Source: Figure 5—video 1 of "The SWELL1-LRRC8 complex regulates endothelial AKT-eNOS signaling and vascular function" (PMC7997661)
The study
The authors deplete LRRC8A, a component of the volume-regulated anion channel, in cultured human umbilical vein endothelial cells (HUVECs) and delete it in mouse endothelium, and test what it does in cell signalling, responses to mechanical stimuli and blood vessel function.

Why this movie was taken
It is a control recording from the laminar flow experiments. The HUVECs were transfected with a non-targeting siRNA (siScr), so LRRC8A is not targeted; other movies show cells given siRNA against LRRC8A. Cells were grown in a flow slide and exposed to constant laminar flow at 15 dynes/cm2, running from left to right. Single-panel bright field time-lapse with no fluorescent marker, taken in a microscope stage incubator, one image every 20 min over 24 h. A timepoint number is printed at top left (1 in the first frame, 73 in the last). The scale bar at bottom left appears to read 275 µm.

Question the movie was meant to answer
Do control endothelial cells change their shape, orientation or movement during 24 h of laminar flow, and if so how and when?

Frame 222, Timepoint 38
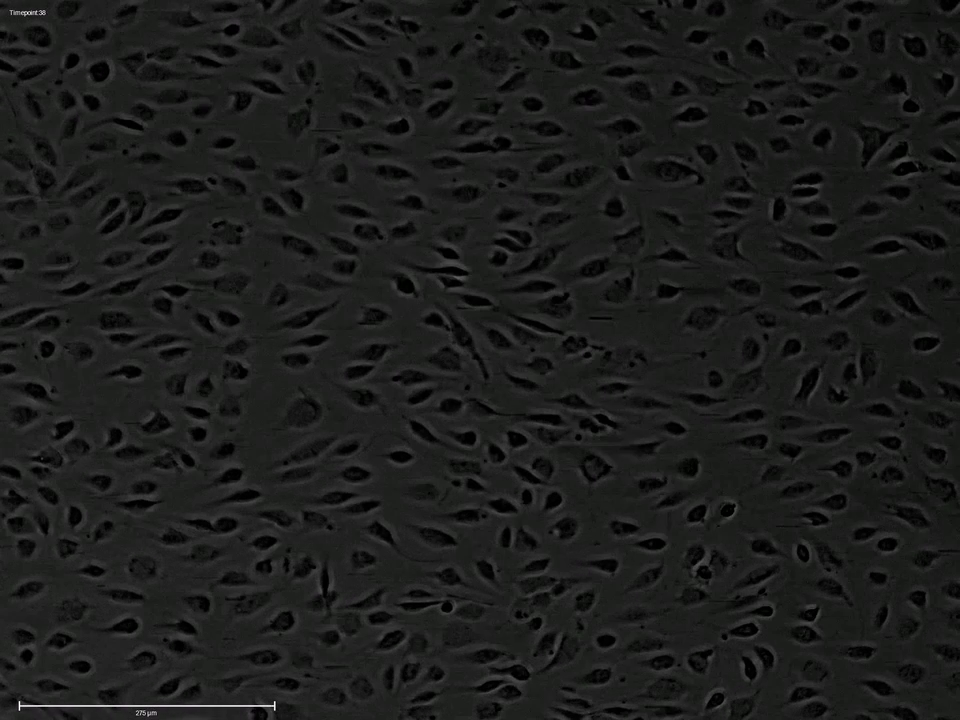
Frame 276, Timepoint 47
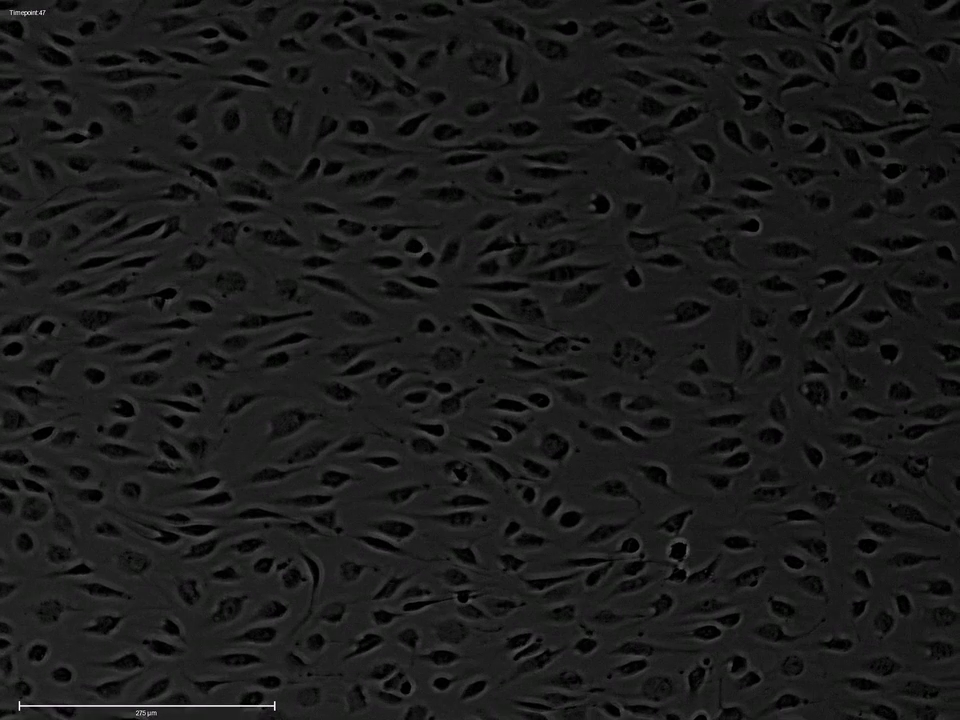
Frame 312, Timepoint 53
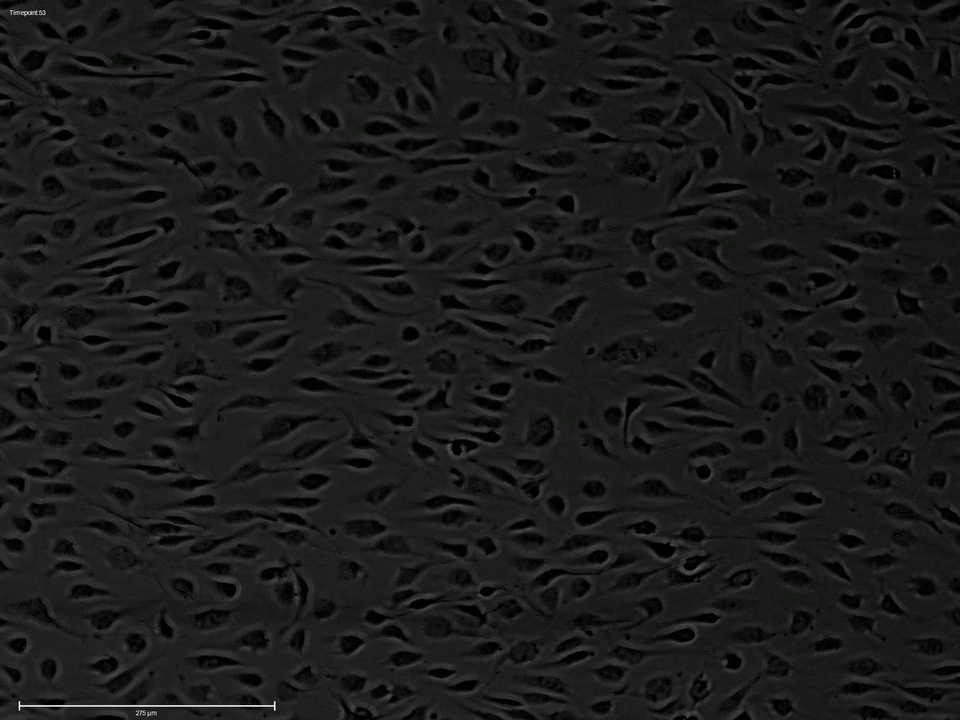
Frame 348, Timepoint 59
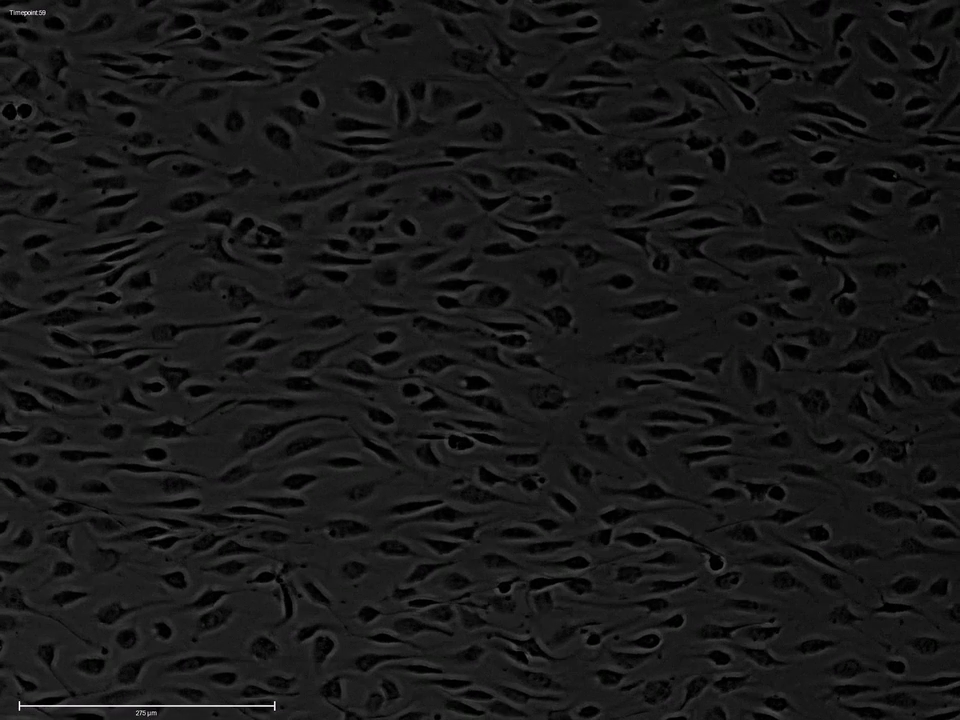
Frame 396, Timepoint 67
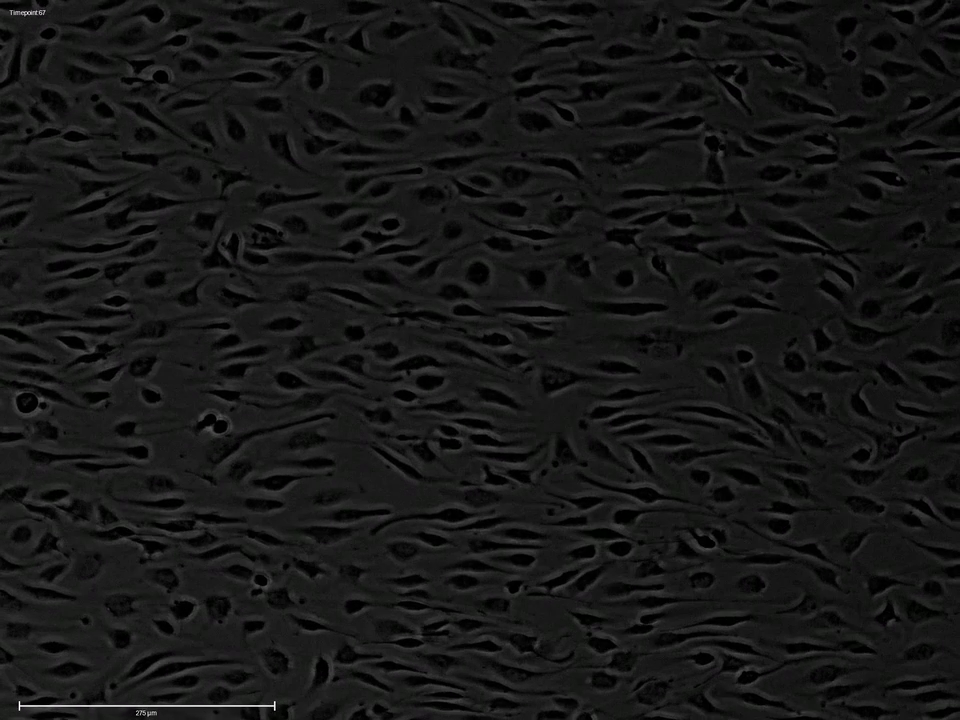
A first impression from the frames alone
Two opposite teardrop polarities coexist among cells crawling upstream. Seen: many slender cells have a thick, dark, blunt end downstream and taper to a thin process upstream. Two large flat cells show the reverse, with a broad body upstream and a long thin process trailing downstream. Established: in other work HUVECs under comparable shear place the Golgi and centrosome upstream of the nucleus, which fits a thin leading process with the nucleus at the rear. Inference: the sheet may hold two migration modes, nucleus-rear with a leading process and lamella-led with an adhesive tail, perhaps set by cell size or adhesion strength. Shape alone does not show which end leads, and the thin lamellae are almost invisible here.

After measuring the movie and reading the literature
Vessel-lining cells taper both ways under flow
In two control movies of human vessel-lining cells crawling against flow, about two thirds of the clearly lopsided bodies (140 of 220 tracks) have the thick end at the back in mid-movie, but only half do later (148 of 306), and cell size before stretching does not predict which shape a cell takes.

Control endothelial cells in this movie turn parallel to the flow and crawl against it. The first reader saw slender bodies with the thick end downstream and two large flat cells with the reverse shape, and suggested two ways of crawling set by size or adhesion.

The tests that count against this come first. In the main movie the blunt-downstream majority is gone for most of the cited window: 74 of 162 clearly tapered tracks at T51-73, and 31 of 77 in the upstream half. Body area before the cells stretch does not predict later taper in either control, in four tests of 217 to 322 tracks. The largest late bodies are mostly blunt-upstream (34 of 42), but that area includes the tail. Of the two flat cells, one was nearly round, then moved about 90 pixels upstream while a tail stretched behind it; the other tapered but hardly moved. Adhesion and which end leads cannot be tested without labels.

What is seen is narrower. At T25-50 the blunt end lies downstream in 75 of 117 clearly tapered tracks in main and 65 of 103 in the second control; pooled, 140 of 220. By T51-73 the pooled count is 148 of 306. Most aligned bodies have no strong taper. The scoring recovers synthetic teardrops of both signs, and the mid-movie bias holds at three thresholds in both controls. Knockdown movies lack it at T25-50 (59 of 138), but one begins with it (17 of 24 at T13-24), and there are two movies per arm.

At T25-50 blunt-downstream cells crawl upstream faster in both controls, by 3.4 and 7.8 um/h, although in main the strictest threshold includes zero. Later the link disappears in main and reverses in the second control. No general shape-speed rule follows.

The best reading is one upstream-crawling population whose outline changes with time. Taper persists weakly within cells (rho about 0.2; in main 41 clear cases keep their taper and 28 change), so some lasting differences are not excluded. Neighbour packing is a serious rival, since the late balance in the second control differs between sides (32/80 left, 44/71 right).

The nearest paper I opened shows flow pushing HUVEC nuclei downstream with the centrosome and Golgi upstream (PMC3798183). That could make a thick rear, but the link is inferred. The source paper reports alignment, elongation and velocity against flow, not taper. What is left as new is the time course in two controls and the mid-movie difference from knockdown; labelled replicate slides would decide it.

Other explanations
1) Two lasting modes set by cell size or adhesion (first reader), about 10%. For: largest late bodies mostly blunt-upstream (34 of 42), weak persistence of taper, cell A. Against: early area predicts nothing in either control, large bodies unbiased at T25-50 (19/39), only 1 of 2 flat cells crawls that way. Adhesion not testable here.
2) Neighbour packing and local sheet layout, about 25%. For: late even split, left/right differences in other2, most bodies near-symmetric. Against: mid-movie bias is directional in both halves of both controls. Not separately tested against local density.
3) Optics, contrast or segmentation, about 10%. Contrast and halos strengthen with time, so faint processes may be clipped differently. For: late values shift with threshold (main 40-50%, other2 51-59%). Against: mid-movie bias holds at three thresholds in 2 of 2 controls (62-69% at the two alternatives); similar optics give none in knockdown; synthetic shapes score correctly. Knockdown bodies needed a different threshold because contrast was lower, a limit on that comparison.

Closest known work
Nearest: PMC3798183 (passages opened): in confluent HUVECs under shear, drag displaces nuclei downstream and MTOC/Golgi lie upstream. Same: cell type and a rear nucleus. Differs: organelle labels, not body taper over 24 h.
PMC4798962 (passages opened): shear makes endothelial cells polarise and migrate against flow; no taper classes in passages read.
PMC13731646 (passages opened): microvascular monolayers migrate against flow, FAK-dependent; no taper classes in passages read.
PMC11213468 (passages opened): aligned arterial cells have a stiff, caveolin-rich downstream end; not shape against speed.
Left as new: the time course of the silhouette bias in 2 controls, and its absence at T25-50 in 2 knockdown movies.

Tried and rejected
Size-sets-polarity: failed, early area does not predict taper in either control; the late area link is inflated by tails. Centroid skew against centroid displacement of the same mask: partly circular, replaced. Pooling observations without track clustering: replaced. A check returned nothing and is unused; the vertical-skew control in a check mostly failed and is unused, replaced by synthetic teardrops. Claim that the bias rises with flow: dropped, other2 is already 26/39 at T13-24. Claim that knockdown never shows the bias: narrowed to T25-50. Claim of a general shape-speed rule: dropped, it reverses late in other2 (+4.6 um/h) and in knockdown other3 (+7.7 [3.1,12.7]). Late reversal of taper in main: not claimed, threshold-sensitive. Knockdown large bodies at T25-50 are also mostly blunt-upstream (3 of 19), a small count that is not interpreted.

